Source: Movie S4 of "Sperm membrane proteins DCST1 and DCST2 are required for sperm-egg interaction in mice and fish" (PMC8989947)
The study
The authors knock out the sperm membrane proteins DCST1 and DCST2 in mice and zebrafish and test what they do in sperm during fertilization.

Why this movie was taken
It follows zebrafish sperm from dcst2-/- males added to a wild-type egg; a companion movie uses wild-type sperm. The genotype is not printed in the frames; it is taken from the caption and file order. Sperm are labelled with MitoTracker Deep Red (magenta), a mitochondrial dye; the grey image is transmitted light. Eggs were kept un-activated until E3 medium was added just before imaging, and stained sperm were added close to the egg during acquisition (20x water-dipping objective). The paper describes the micropyle as a preformed funnel in the egg coat through which sperm reach the egg membrane (oolemma); it is not labelled in the frames shown. Single panel, 100 frames, clock running from 0 to 125 s (about 1.3 s per frame if evenly spaced). Scale bar 50 µm.

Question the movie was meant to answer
Where do the dcst2-/- sperm go around the egg and its micropyle after they are added, and how do they behave there over time?

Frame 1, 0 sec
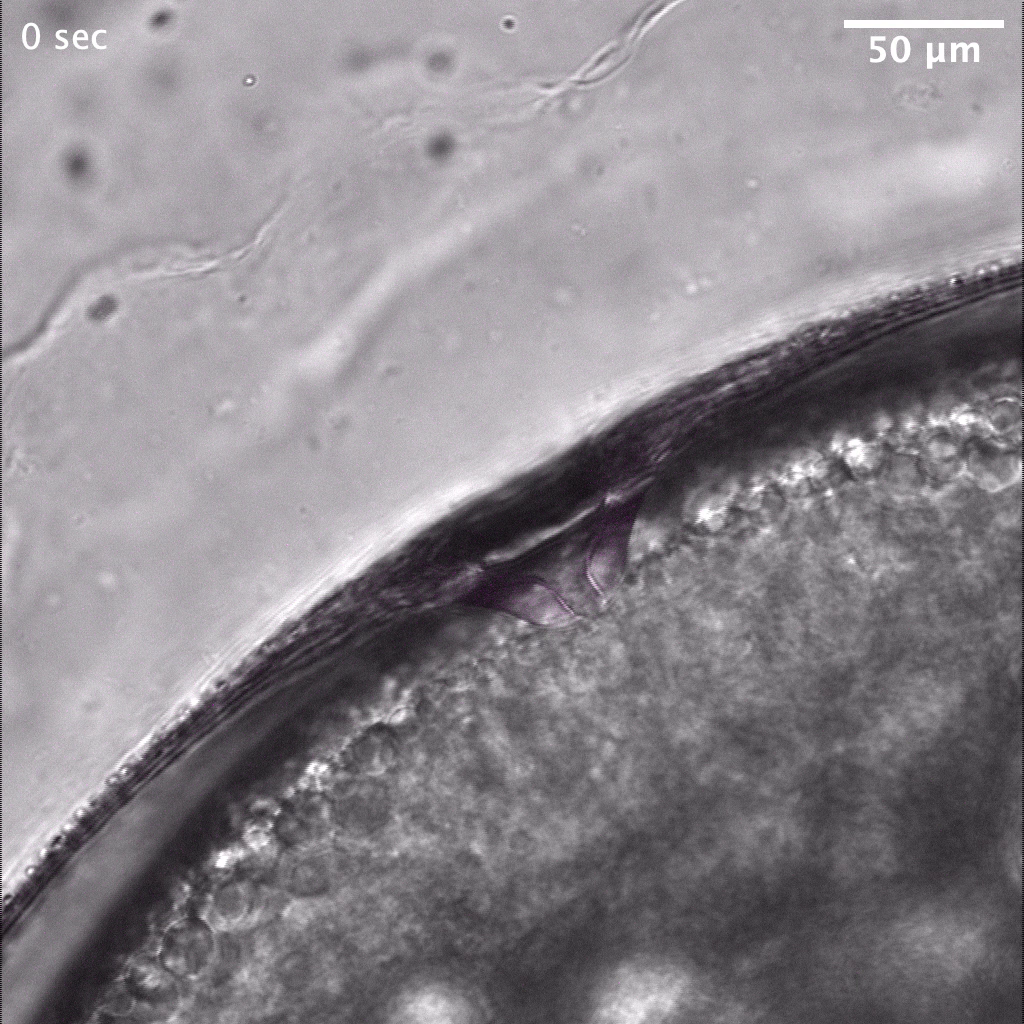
The zebrafish egg is waiting to be fertilized, and no sperm have arrived: I see no compact MitoTracker-positive bodies in the medium, along the coat or in the micropyle. The egg's protective coat, the chorion, curves over the cell and dips inward as a funnel, almost certainly the micropyle cut in profile, whose narrow end meets the egg surface. The weak, diffuse signal in the funnel walls follows the coat material, so it is probably autofluorescence or background rather than sperm mitochondria.

Fish sperm generally lack an acrosome and do not digest through the coat, so this canal is their route to the oolemma. Water triggers both a short burst of sperm swimming and egg activation, in which cortical alveoli release their contents and the chorion lifts away. Here, rounded vesicles, probably cortical alveoli, still line the cortex, and the gap beneath the chorion is narrow, which suggests that activation by E3 is at most at an early stage.

DCST2 is a sperm membrane protein needed for sperm-egg interaction. Adding mutant sperm to a wild-type egg asks where fertilization breaks down: in swimming to the egg, in finding and entering the micropyle, or in holding onto the oolemma once there.

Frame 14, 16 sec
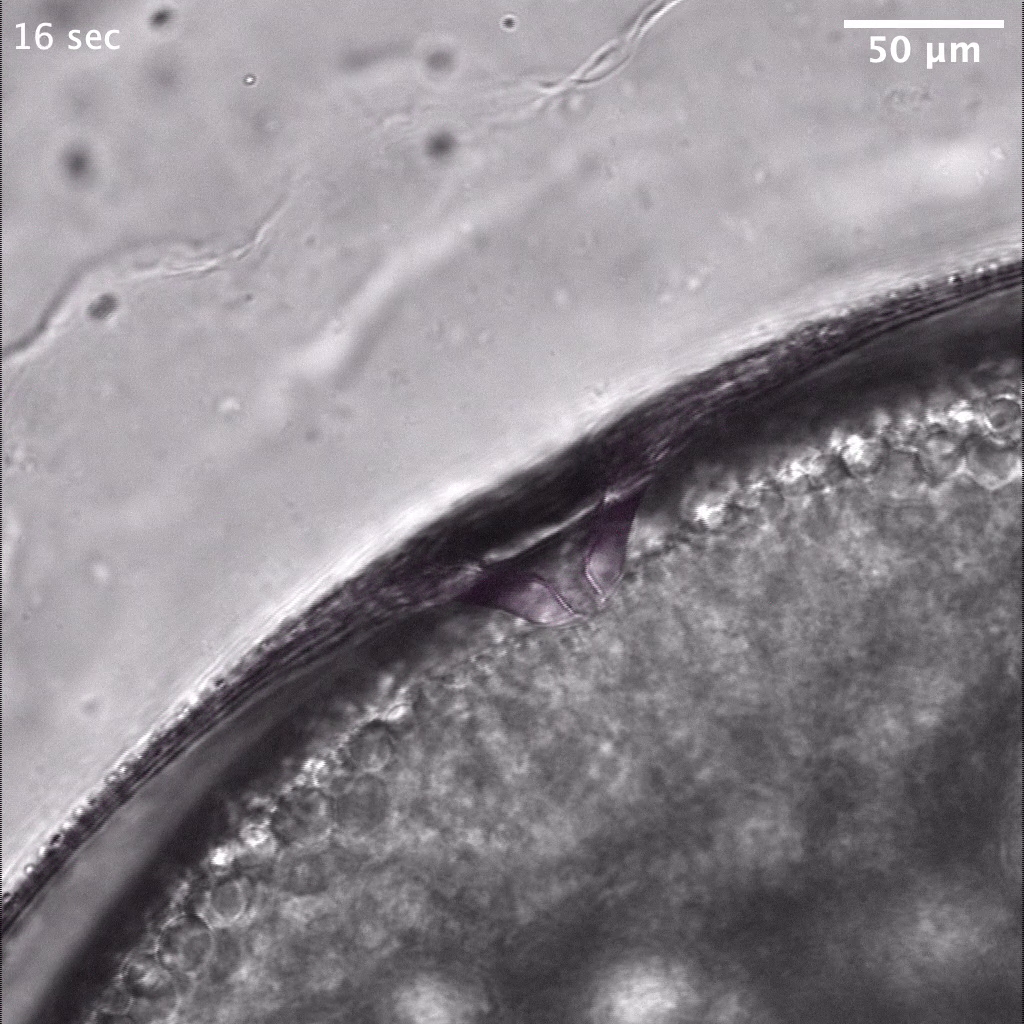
The egg is still waiting: over these 16 seconds no compact MitoTracker-positive sperm appear in the medium, along the chorion or in the micropyle. The weak signal in the funnel walls keeps the same outline and roughly the same strength before any sperm arrive, which supports reading it as signal from the coat itself.

The egg shows no clear sign of a full activation response. The rounded cortical vesicles persist, I see no wave of them disappearing, and the narrow end of the funnel stays against the egg surface instead of being pulled away by a lifting chorion. The granular interior shifts subtly, which could be slow cytoplasmic movement or slight settling of the egg, and does not by itself indicate activation.

The route to the oolemma therefore still looks open for the mutant sperm. The lack of contact so far says nothing about DCST2, because no sperm have yet reached the imaged region to be tested.

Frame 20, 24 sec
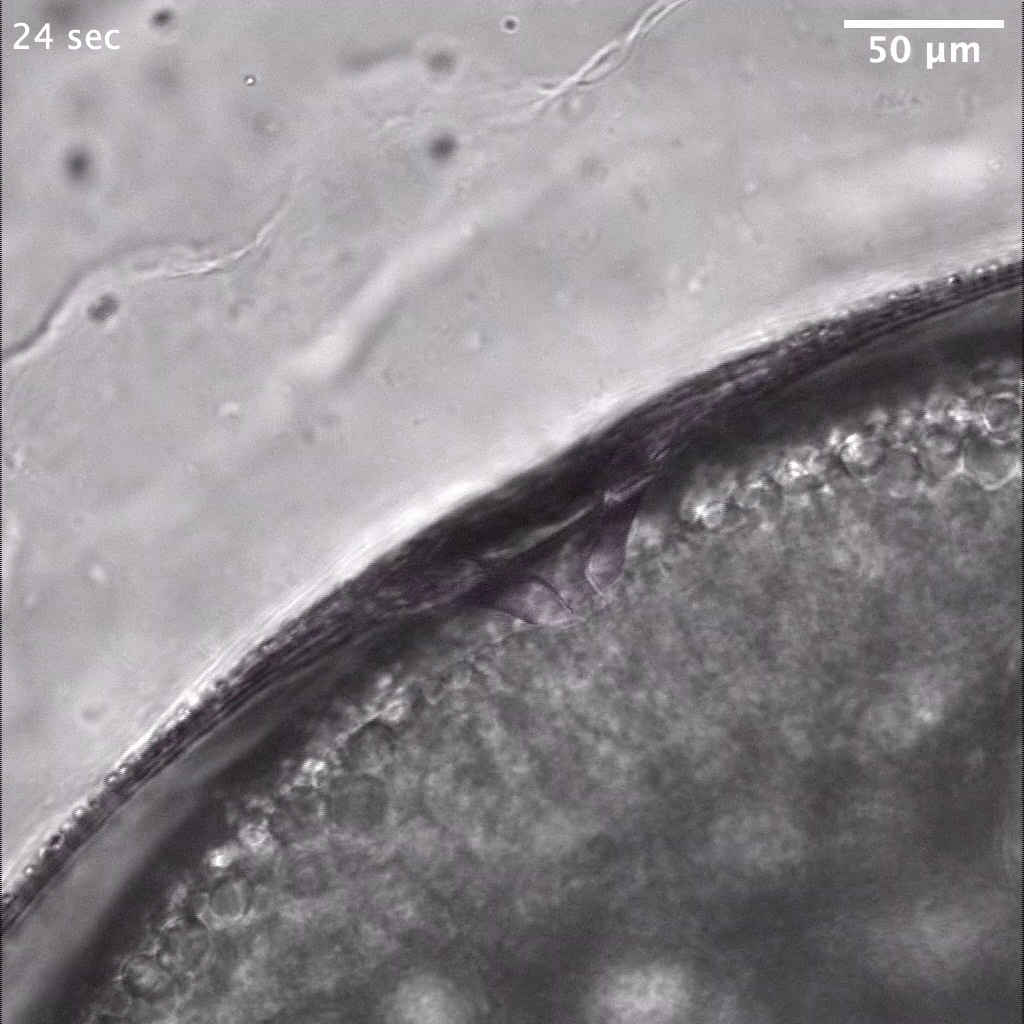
The egg remains unfertilized, with no discrete MitoTracker-positive sperm yet in the medium, along the chorion or in the micropyle. The cortical vesicles hold steady until about 21 seconds, then lose contrast together at 22 seconds and partly recover by 24 seconds. Cortical alveolus release would remove vesicles for good and usually spreads across the egg, whereas here they reappear in the same places, so a slight focus shift or jolt explains the change better than activation. The funnel still meets the egg surface, and the chorion has not visibly lifted.

The signal in the funnel walls weakens slightly at the same time, which fits the coat moving a little out of focus rather than any change in the micropyle. The jolt could come from sperm suspension being added nearby, but that is a guess. The interval therefore still does not test whether mutant sperm can find the micropyle.

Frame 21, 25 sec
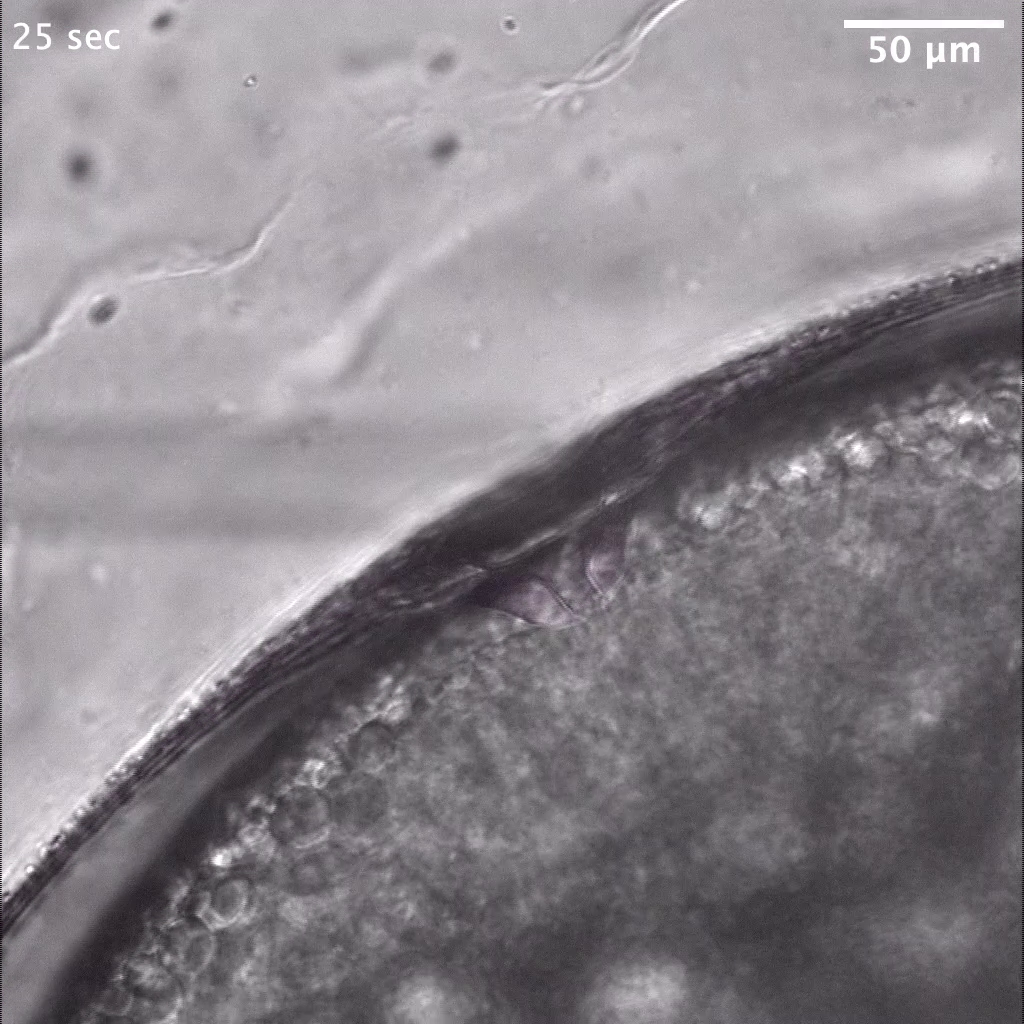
The egg stays unfertilized and shows no sign of activation in this second: no compact MitoTracker-positive sperm are visible in the medium, along the chorion or in the micropyle. Cortical vesicles still line the egg surface on both sides of the funnel, some sharper and some fainter than a second ago. This mix fits a small shift in the plane of focus, and there is no directional loss of the kind expected from cortical alveolus release. The upper part of one funnel wall also fades while the narrow end stays against the egg surface, so the micropyle is probably being viewed at a slightly different depth rather than changing shape.

Broad shadows now cross the medium beside the chorion. They are too large and diffuse to be sperm, and could come from a pipette passing through the light path as sperm are added. That would support the earlier guess of a delivery-related jolt, but the pipette itself is not seen. The mutant sperm remain untested here.

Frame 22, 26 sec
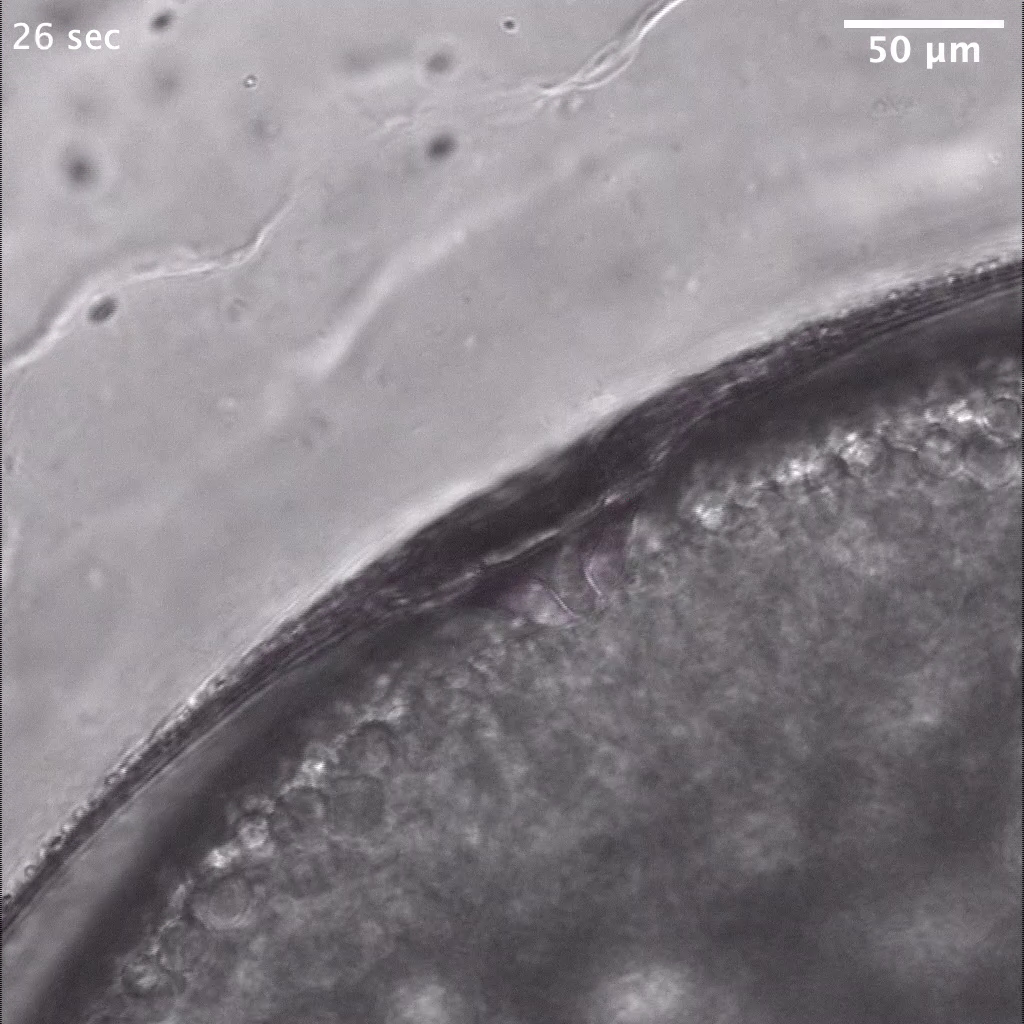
The egg remains unfertilized and, as far as this second shows, unactivated: no compact MitoTracker-positive sperm appear in the medium, along the chorion or in the micropyle. Individual cortical vesicles on both sides of the funnel sharpen or blur, but most can be matched to the previous second. The upper funnel wall that had faded is visible again. Both changes fit a wavering plane of focus better than cortical alveoli releasing their contents, and the gap beneath the chorion has not clearly widened.

The sharp-edged shadows in the medium have gone, but the light has not recovered: much of the medium is now evenly dimmer, by about 10%. Something therefore still blocks part of the light above the egg, and a pipette held there remains possible, though it is not seen, so this is only weak evidence that sperm are being delivered. Debris outside the egg keeps its position, giving no sign of a strong current here, although it may be stuck down. The mutant sperm still have not been tested against the micropyle.

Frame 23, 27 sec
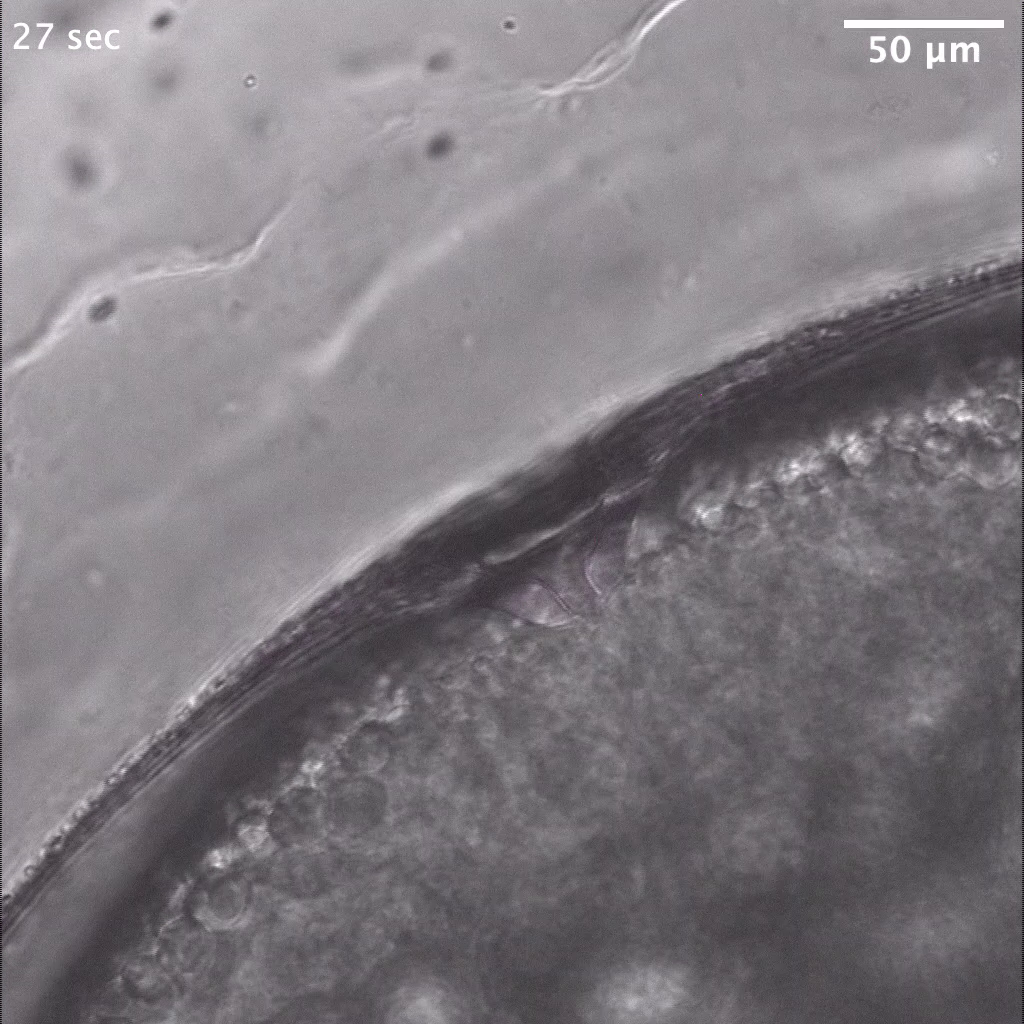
The egg did not visibly change in this second: it remains unfertilized, with no compact MitoTracker-positive sperm in the medium, along the chorion or in the micropyle. Rounded cortical vesicles still line both sides of the funnel, several of them clearly outlined and in the same places as before. Cortical alveoli that had released their contents would be lost for good, so this again favours a small change in focus over activation. The funnel's narrow end stays against the egg surface, and the chorion has not lifted further.

The medium beside the chorion dims by another 10-15% and does so everywhere, including beside the thicker coat, so the disturbance in the light path is still growing. Something above the egg, perhaps the pipette or moving fluid, may be present, but neither is seen. The mutant sperm remain untested at the micropyle.

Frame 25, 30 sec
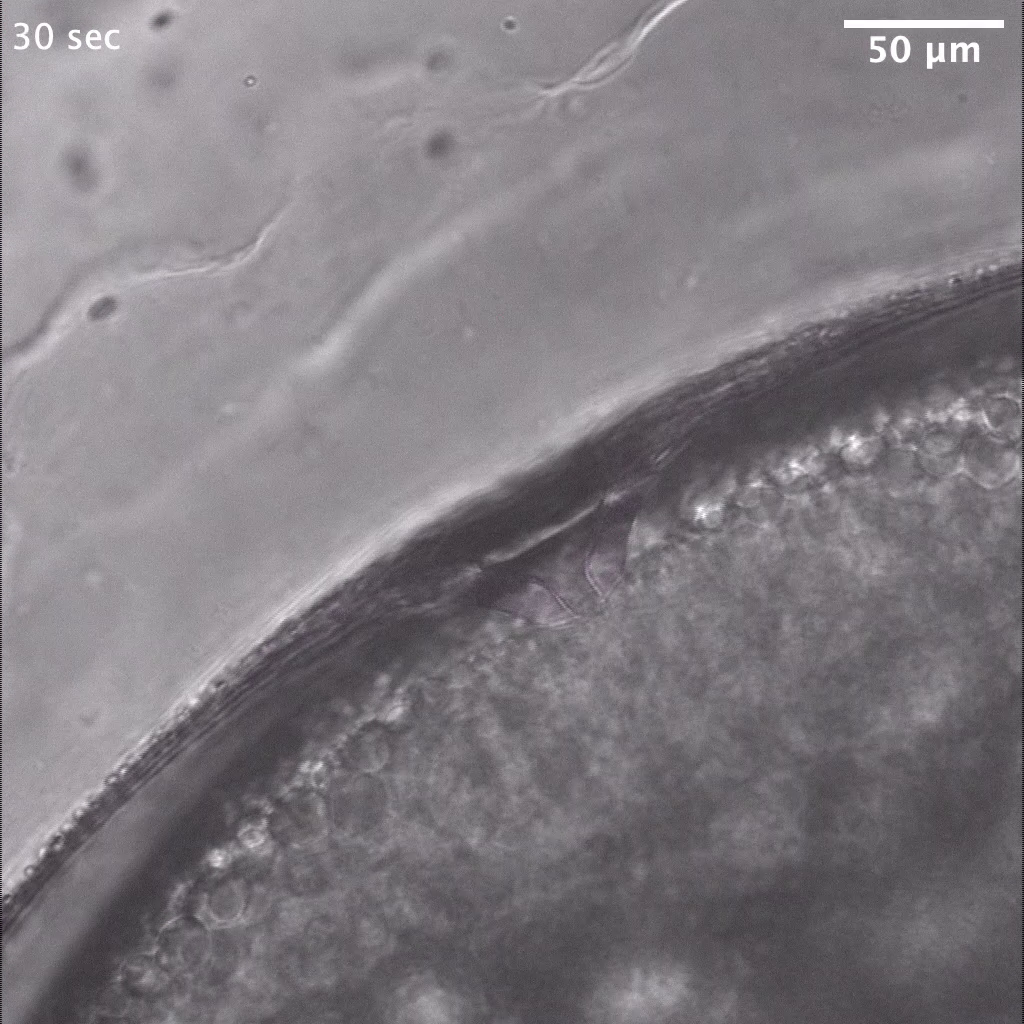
The egg remains unfertilized and shows no activation over these three seconds: no compact MitoTracker-positive sperm are visible in the medium, along the chorion or in the micropyle. Cortical vesicles persist on both sides of the funnel, with individual outlines sharpening or softening in place. The gap beneath the chorion does not measurably widen, and the funnel's narrow end stays against the oolemma. An egg expelling its alveolar contents would be expected to lose vesicles progressively and push the chorion outward.

The medium beside the thicker coat keeps dimming gradually, so whatever disturbs the light path is still present, probably above the imaged plane. A small dark particle also appears in the medium there by 30 seconds. It lacks visible MitoTracker signal, so it may be debris carried in by fluid; a sperm out of focus cannot be excluded from one frame. It is at most a weak hint of delivery, and the mutant sperm remain untested at the micropyle.

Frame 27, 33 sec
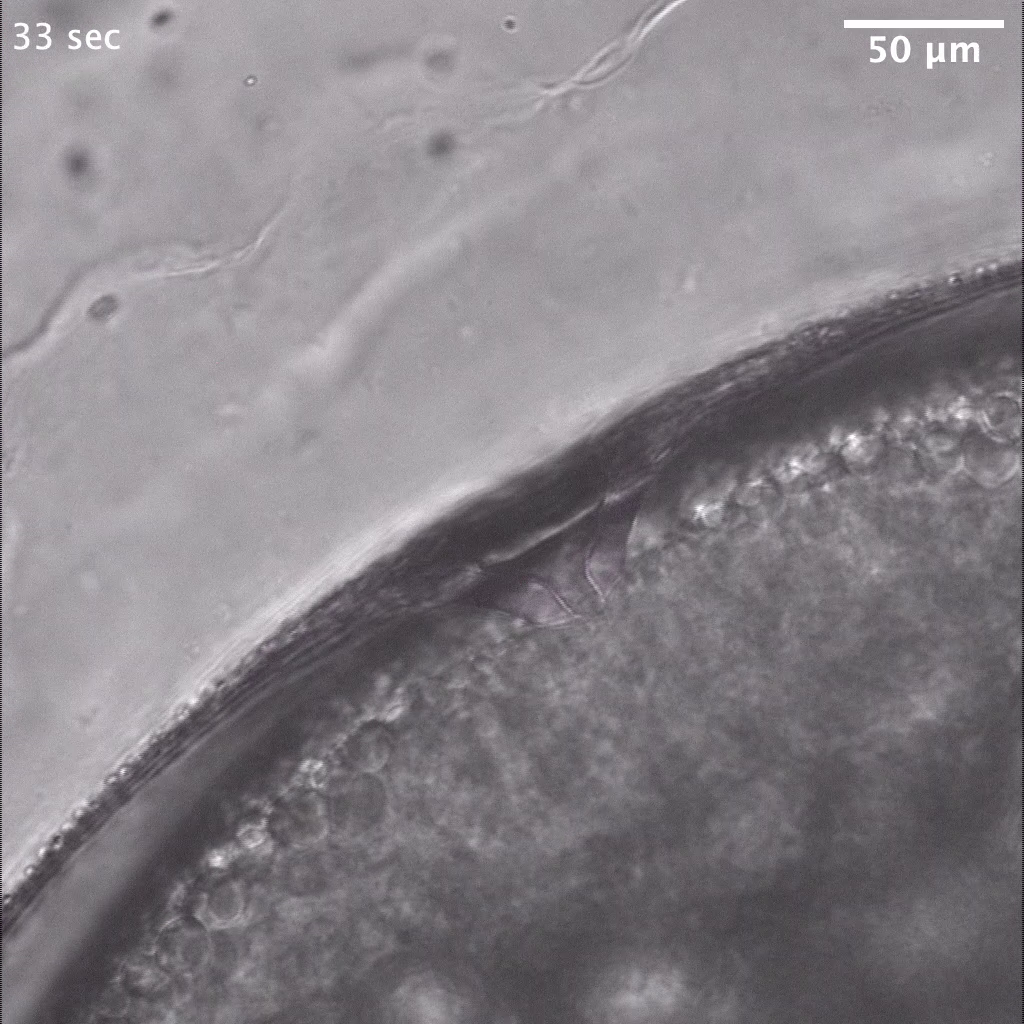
The egg did not visibly change over these three seconds. It remains unfertilized and shows no sign of activation, and no compact MitoTracker-positive sperm appear in the medium, along the chorion or in the micropyle. The same cortical vesicles sit on both sides of the funnel, whose narrow end still meets the egg surface, and the gap beneath the chorion has not widened. The egg has therefore begun neither a visible release of its cortical alveoli nor a lifting of its coat, and the micropyle keeps its shape.

The medium beside the chorion brightens again, so whatever dimmed the light has largely passed. The small dark particle seen at 30 seconds is no longer in its place, so it was probably loose material that drifted away or out of focus. With no MitoTracker signal or trackable swimming path, it now counts for even less as a sign of sperm delivery. The mutant sperm remain untested at the micropyle.

